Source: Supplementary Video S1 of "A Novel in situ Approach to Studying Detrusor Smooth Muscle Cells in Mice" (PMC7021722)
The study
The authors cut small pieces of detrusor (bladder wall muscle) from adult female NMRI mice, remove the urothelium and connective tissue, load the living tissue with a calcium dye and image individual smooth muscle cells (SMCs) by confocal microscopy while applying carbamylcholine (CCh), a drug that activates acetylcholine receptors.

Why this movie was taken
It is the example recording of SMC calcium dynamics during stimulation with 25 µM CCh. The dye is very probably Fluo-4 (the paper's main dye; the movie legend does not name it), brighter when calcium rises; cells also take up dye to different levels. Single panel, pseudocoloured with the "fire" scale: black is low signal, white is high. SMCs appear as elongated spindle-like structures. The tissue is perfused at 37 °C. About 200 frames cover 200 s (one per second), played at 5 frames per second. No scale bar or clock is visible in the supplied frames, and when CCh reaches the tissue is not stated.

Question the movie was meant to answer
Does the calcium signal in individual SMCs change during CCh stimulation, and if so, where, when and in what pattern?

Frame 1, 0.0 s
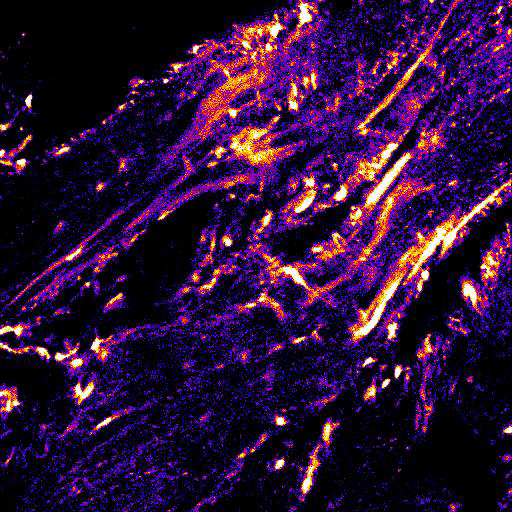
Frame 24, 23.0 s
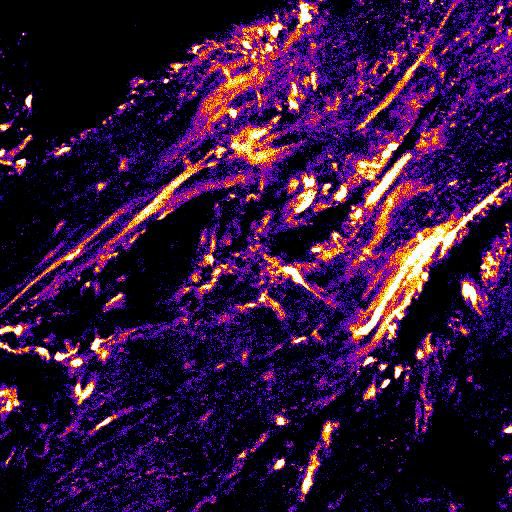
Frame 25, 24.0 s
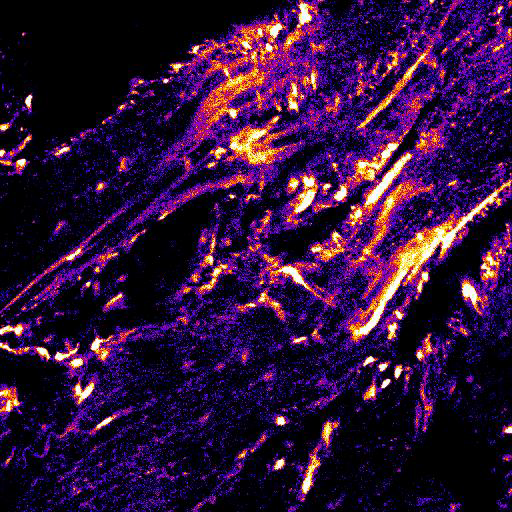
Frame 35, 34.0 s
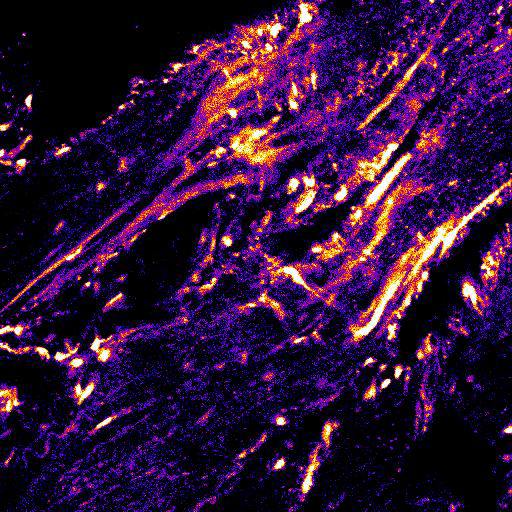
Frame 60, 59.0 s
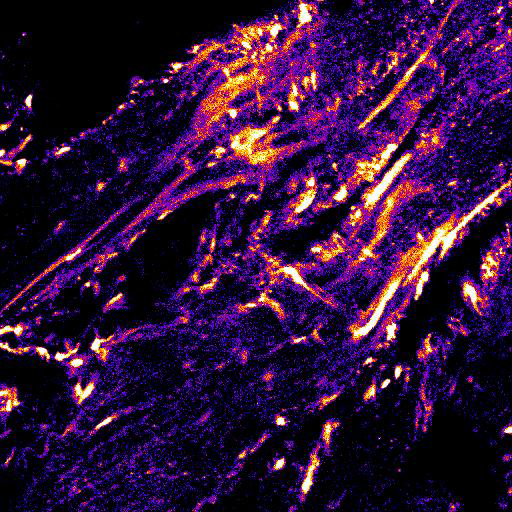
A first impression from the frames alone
A matrix cell behaves as a regular oscillator of about 40 s, with a slightly longer last cycle. Seen: onsets near 31, 70, 111, 152 and 197–198 s, so intervals of about 39, 41, 41 and 46 s. The same body also looks lit at 0 s and dimmer by 5–11 s, which fits the tail of an earlier event that the notes did not link to it. Decay is slower after the 152 s event, lasting to about 179 s. It stays in place. Nearby muscle cells fire every few seconds with no such cycle. Established: interstitial cells of guinea-pig detrusor show slow calcium transients independent of muscle. Inference: an intrinsic store-based oscillator, perhaps slowing as stores or receptors adapt. One longer interval is weak evidence of slowing.

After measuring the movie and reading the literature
Steady 40-second calcium oscillator, already plotted by authors
One small round cell between bladder muscle bundles has a slow calcium pulse about every 40 seconds, but the authors already outlined this very cell (ICC-like cell 3 in Supplementary Fig. S1) and plotted its pulses for 35 minutes, where the one longer cycle seen here is followed by ordinary ones.

Three things could not be tested here: what the cell is (no marker), what drives it (no blockers) and why it slows (no time control).

The observation is real, for one cell and five onsets. A small round body at (227,241) brightens at 30.3, 69.6, 110.2, 151.3 and 198.1 s, giving intervals of 39.3, 40.6, 41.1 and 46.8 s. Frame 1 catches the tail of an earlier event. Drift is below half a pixel, landmarks show no consistent step and other bodies flash at other times, so this is not focus, movement or illumination. Four intervals alone are weak proof of a clock (P=0.04 if a long dead time is allowed).

It is not new. Supplementary Fig. S1 shows the same field, and its ICC-like cell 3 falls on this body. In the 25 µM CCh window its trace peaks at about 32, 73, 114, 151 and 200 s, with the same slow decay. Of 42 slow sites in the movie only this one matches all five without a missed or extra event. The text already describes highly regular oscillations, unsynchronised with muscle and not affected by CCh.

The published trace also answers the proposed slowing. The intervals after the long one are about 40, 45 and 40 s, so the last cycle in the movie was not the start of adaptation. Over 35 min, read by eye, the interval does lengthen in this cell, from about 31 s before the drug to 53 s after washout. That may be rundown, dye or light load, or a lasting drug effect. The rhythm is present before CCh, so CCh does not create it.

Some measurements went against me. A steady growth of the quiet gap, which I first reported, fails at lower thresholds, and the stretched fourth event is long only in its lower half. Correlation with three muscle regions is small (0.13-0.18) but at P=0.08-0.10, so weak coupling is not excluded.

What the cell is remains open. The authors warn that a cross-cut muscle cell can look the same, and some of their muscle cells have similar slow waves. I favour an interstitial cell because guinea-pig intramuscular interstitial cells oscillate at 1.45 per min, about every 41 s. This is resemblance, not proof.

One leftover: labels 1 and 2 in Supplementary Fig. S1 are probably swapped between image and traces, since each trace is fully matched by only 1 of 42 sites, at the other label. It is a correction, not biology.

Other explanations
1. Transversely cut SMC with spontaneous activity. For: the authors say they could not always tell the two apart; phenotype (i) SMCs (58 cells, 38.2%) were unaffected by CCh and the two plotted show slow, regular transients; the authors call their ICC-like cells spindle-shaped, while this profile is round. Against: small, lies in matrix, slower than the spiking muscle here. About 0.2.
2. Other cell type (fibroblast, immune or vessel-associated). For: no marker; guinea-pig perivascular interstitial cells have 26.8 s events. Nothing specific against. About 0.1.
3. Focus, drift or illumination artefact. Against: drift under 0.5 px, no consistent landmark step, neighbours out of phase. Under 0.01.
4. CCh creates the rhythm. Against: it is present at 0 µM before the drug and after washout. Under 0.03. Modulation of the rate by CCh is not excluded.
5. The 46.8 s interval marks adaptation under way. Against: the next intervals are about 40-45 s. About 0.05. For: there is a long-run lengthening, but it is much slower and does not single out this cycle.
6. Chance regularity. Not excluded by 4 intervals (P=0.04 at 28 s dead time); made unlikely by 47 published intervals with SD 2-5 s per step (by eye).

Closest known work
PMC7021722 (source, opened): same cell, same events, same trace. Only the interval numbers are added here.
PMC3541194 (opened): guinea-pig bladder, fluo-4. Intramuscular ICC (19 cells) oscillate at 1.45±0.18 per min (about 41 s), events 10.5 s, against 8.07 per min in SMCs (25 cells), uncorrelated before nerve stimulation. Same frequency class; differs in species, preparation (mucosal) and lack of CCh.
PMC13134435 (opened, passages only): review, general context.
PMC13506759 (opened, passages only): later mouse detrusor study; nothing on interstitial oscillators in the passages found.
PMC5431123 (abstract only): disputes KIT as a bladder interstitial-cell marker.
PMC1665119 (Hashitani 2004): not in the open collection, not read; the source cites Hashitani et al. for ICC activity independent of SMC.
Left as new: nothing biological; a probable label swap in S1.

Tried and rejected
Focus, drift, background steps: rejected. Coupling to muscle and neighbours: 0 of 12 regions below P=0.05, three muscle regions at 0.08-0.10, so neither shown nor excluded. The first comparison gave only null medians, which the muscle values slightly exceeded, and was replaced. Steady growth of the recovery gap, and 'the stretched event explains the long cycle': both depend on the threshold, dropped. Adaptation shown by the last interval: rejected by the published continuation. CCh as cause of the rhythm: rejected. Plateau and decay modelling: not pursued because of clipping.

